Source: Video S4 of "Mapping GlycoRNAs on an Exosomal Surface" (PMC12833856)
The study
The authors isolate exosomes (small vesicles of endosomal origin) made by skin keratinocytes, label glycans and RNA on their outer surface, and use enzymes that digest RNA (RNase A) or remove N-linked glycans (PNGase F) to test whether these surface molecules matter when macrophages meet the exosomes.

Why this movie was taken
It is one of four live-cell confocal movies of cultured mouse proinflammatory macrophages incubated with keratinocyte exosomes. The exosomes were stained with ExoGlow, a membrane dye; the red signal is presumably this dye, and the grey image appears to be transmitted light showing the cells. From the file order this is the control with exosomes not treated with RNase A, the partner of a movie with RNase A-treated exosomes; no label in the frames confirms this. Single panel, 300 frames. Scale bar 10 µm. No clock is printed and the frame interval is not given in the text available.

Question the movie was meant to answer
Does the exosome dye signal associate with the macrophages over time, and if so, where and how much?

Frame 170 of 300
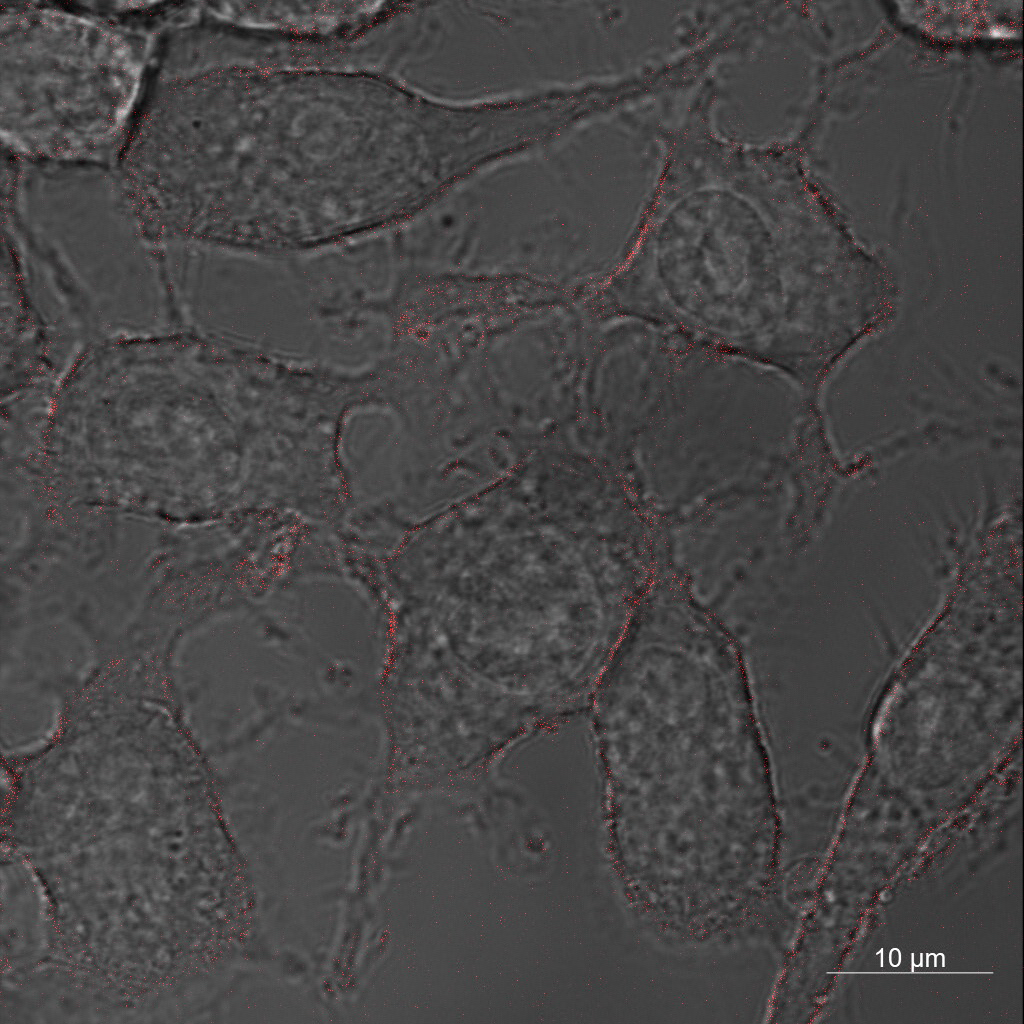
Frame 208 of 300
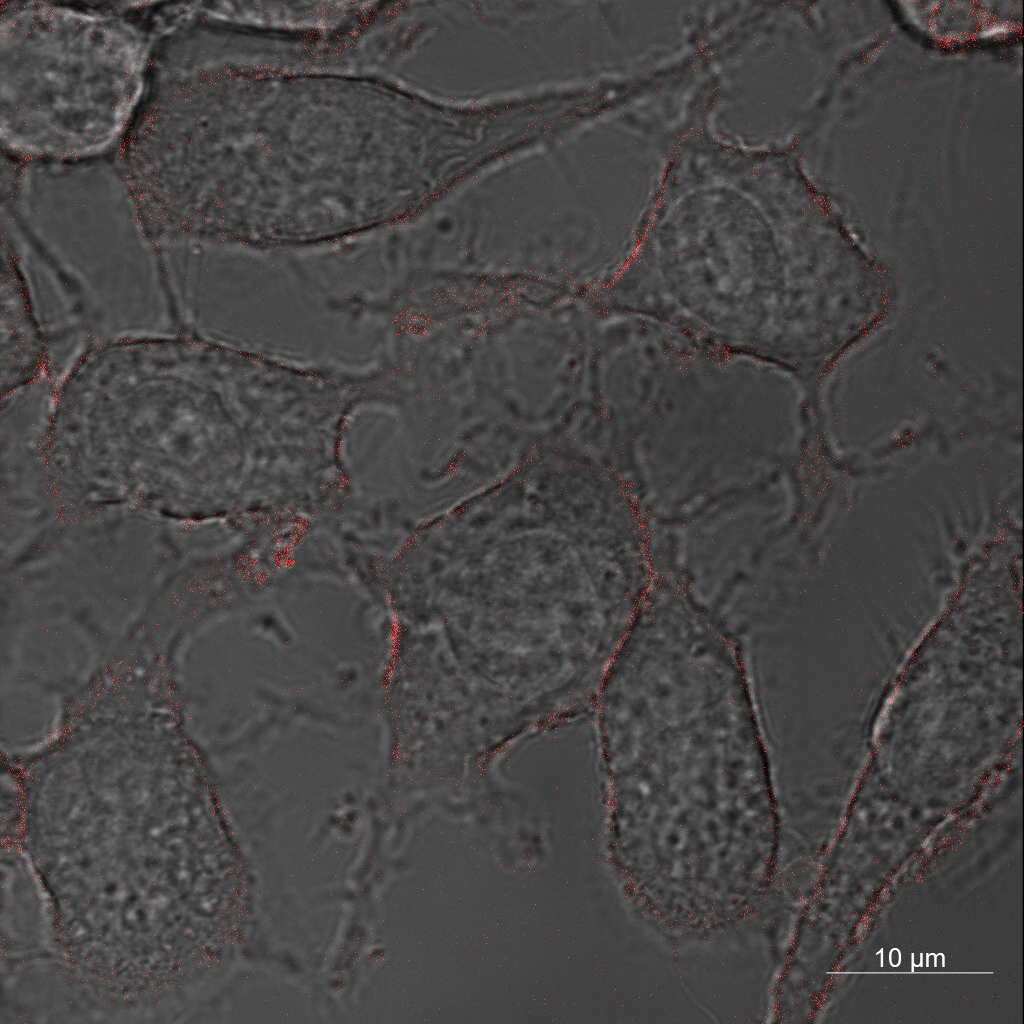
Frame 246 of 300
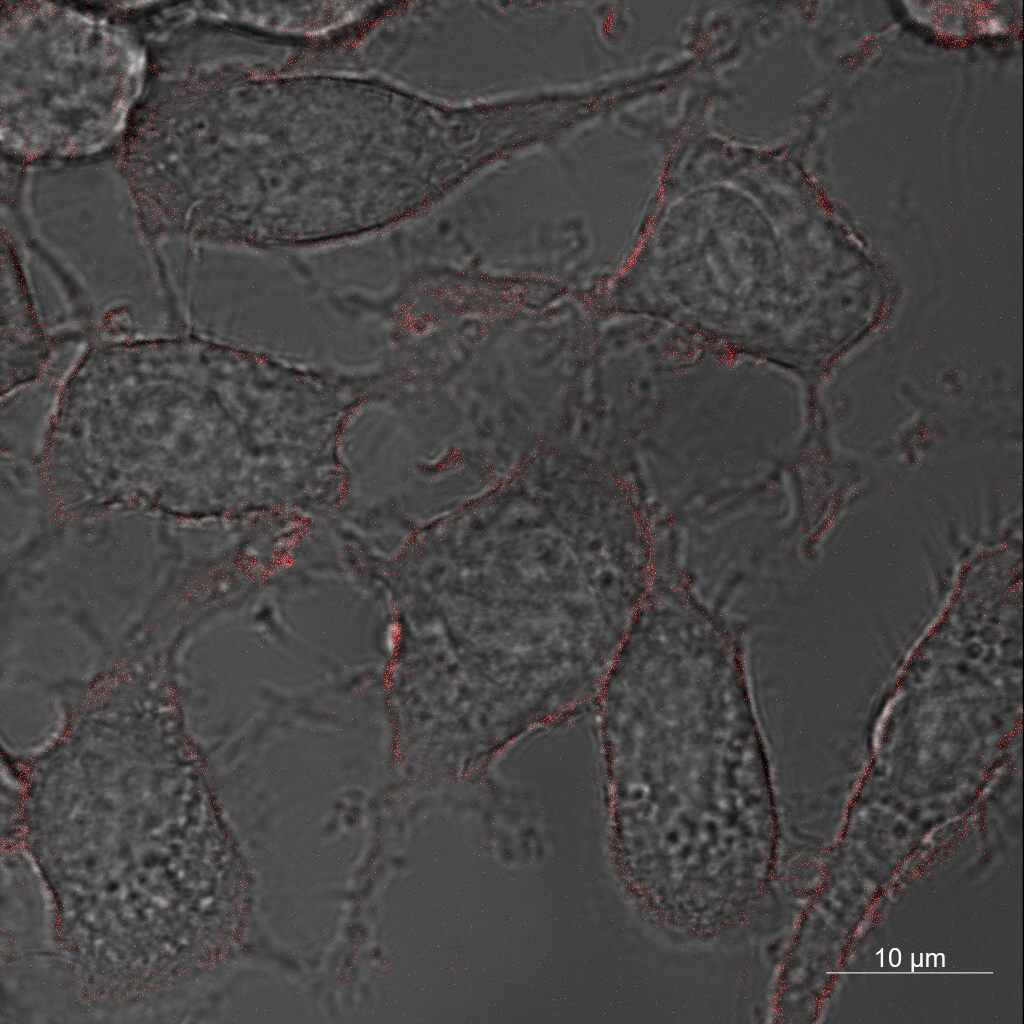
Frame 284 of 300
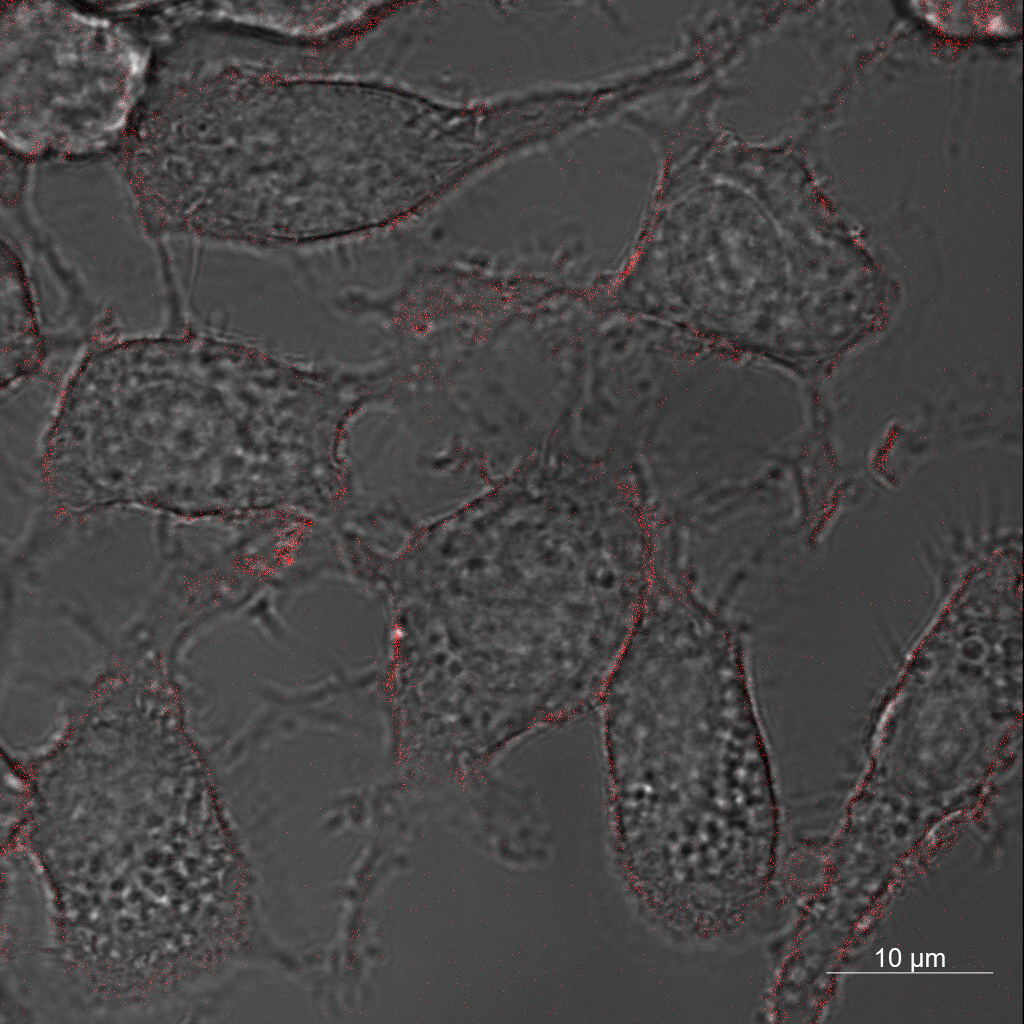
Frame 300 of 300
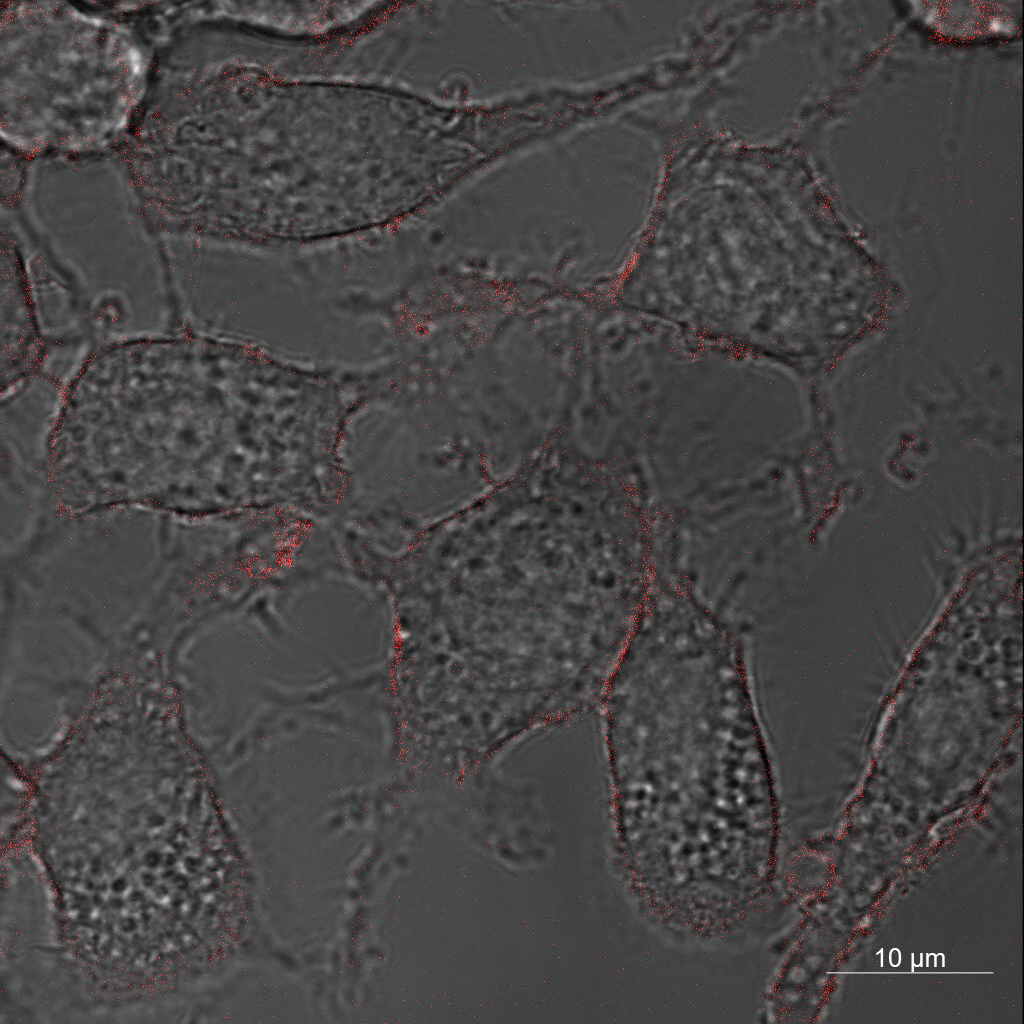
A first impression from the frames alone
Late vacuoles crowd one end of some macrophages but carry no visible ExoGlow, although the plasma membrane is already dyed. Seen: round dark or bright-centred bodies become distinct from about frames 188-208 and are crowded by 257-300. In the oval and lower-left cells they collect toward the lower end; the upper cell changes far less. Their rims show no clear dye while the cell margins do. Inference: macropinosomes formed from this labelled surface should inherit dyed membrane, so undyed rims argue for swollen older endosomes or lysosomes, lipid droplets, or dye too thin to detect. The vacuoles may be a response to the exosome preparation, the free dye or the light. The background does not mention them. A focus change could improve their contrast, but the difference between cells argues against that as the only cause.

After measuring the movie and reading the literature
Vacuoles lacking exosome dye in two macrophages
Over about half an hour round bodies accumulated in all seven macrophages counted in one field, and in the two cells where it could be tested the rims of these bodies carried almost none of the exosome dye that coated the cell margins; why they form is untested.

What cannot be settled comes first. Nothing here marks the compartment, and there is no dye-only, exosome-free or dark field. The movie can show that bodies appear and whether they look dyed, not what they are or why they form.

Macrophages constantly fold surface membrane inward, so vacuoles made from a labelled surface might be expected to carry label. In this field, LPS-treated RAW 264.7 cells gain ExoGlow along their margins while round bodies appear inside.

Counts rise in 7 of 7 cells, from 7 to 48 in the oval cell and 6 to 40 in the lower-left cell, down to 7 to 16 in the upper-right cell. The rise starts near frames 95-145 in the three cells fitted, earlier than the reader judged. Crowding to one end is clear in the lower-left cell (32 vs 7) and weak in the oval cell (25 vs 17).

Focus is a real concern. Nuclear outlines fade early and grey edge contrast doubles, which would inflate a fixed-threshold count. Against focus alone, the fading precedes the bodies, neighbours differ widely, red margin width stays constant at one segment, and one far-right ring widens from about 0.9 to 1.4 um, though in a step that could be a fitting effect.

Dye at the rims was testable in 2 of 7 cells. Oval rims match cytoplasm (0.69 vs 0.64). Lower-left rims are slightly above it (0.75 vs 0.64, null limit 0.74). Margins reach about 14, so rim dye is at most around 2% of the margin as displayed. Other cells are untestable because margin dye leaks into the masks.

Swollen older compartments are my leading reading at about 45%. Lipid droplets, focus, and macropinosomes whose dye was sorted away all remain open, so the reader's inference is reasonable but undecided.

The trigger is also open. The field slows by 45% and the RNase A field does not, but S1, almost undyed, slows by 28% with no increase in bodies. S2, the other untreated control, shows a modest rise without crowding. Crowding therefore repeats in 0 of 3 other movies, which counts against a general exosome effect.

The passages read in the paper do not mention vacuoles, and S14 marks margins. Rapid vacuole formation is known under other stimuli (PMC4329815). What remains new is small: dye-poor late bodies in two cells beside dyed margins. LysoTracker, dextran and lipid stain in dye-only and dark fields would decide it.

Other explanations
1. Focus or cell-height change revealing existing bodies: about 20% as main cause, likely a contributor. For: early loss of nuclear outlines, doubled grey edge contrast, fixed-threshold counting, rise in 7 of 7 cells. Against: timing, unequal rise between neighbours (16 to 48 at the end), constant red margin width at one segment, one widening ring.
2. New macropinosomes from labelled membrane: about 15%. For: RAW cells make them (review); lower-left rims slightly above null. Against: rims at most about 2% of margin in two cells. Not excluded: dye may be sorted away or may sit in vesicles stuck to the surface.
3. Lipid droplets: about 15%. For: round, refractile, no dye expected. Against: late far-right bodies are rings with flat centres; no lipid stain.
4. Other: about 5%.
Trigger rivals: exosomes with intact surface RNA (about 10%). For: absent in S3. Against: no crowding in S2, one field per condition, S3 cells differ from frame 1. Not assignable: about 25%.

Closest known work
Nearest opened: PMC4329815 (passages). Same: phase-lucent vacuoles appear on this time scale (13-80 min after a compound). Differs: drug-treated glioblastoma cells, traced to macropinosomes. Left as new: only that, in two macrophages, late bodies lack the exosome dye that marks the margin.
PMC9630563 (opened, passages): review of macropinosome ion and volume control in immune cells; no exosomes.
PMC5699187 (opened, passages): membrane-dye uptake confounded by labelled contaminants; no vacuoles.
PMC12833856 (source, opened): dye uptake, no vacuoles.
PMC8203412, PMC12537989, PMC8297618: abstracts only; vacuoles or macropinosomes under other stimuli.

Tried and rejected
Duplicate or spliced frames: none. Focus as sole cause: disfavoured, not excluded. Dye-linked slowing: dropped as evidence, since nearly undyed S1 also slows 28%. Surface-only labelling in the whole field: dropped, since upper and upper-right interiors are above background. Pooled rims in left, far-right and central cells: not usable, margin leakage. Strong polarity in the oval cell: weak by count. Sensitivity came from matched random sites; no visibly dyed vacuole was available as a positive control, though the same red average shows the margins. Direct literature match: none in checks. All 40 calls are used, so no further test was run.

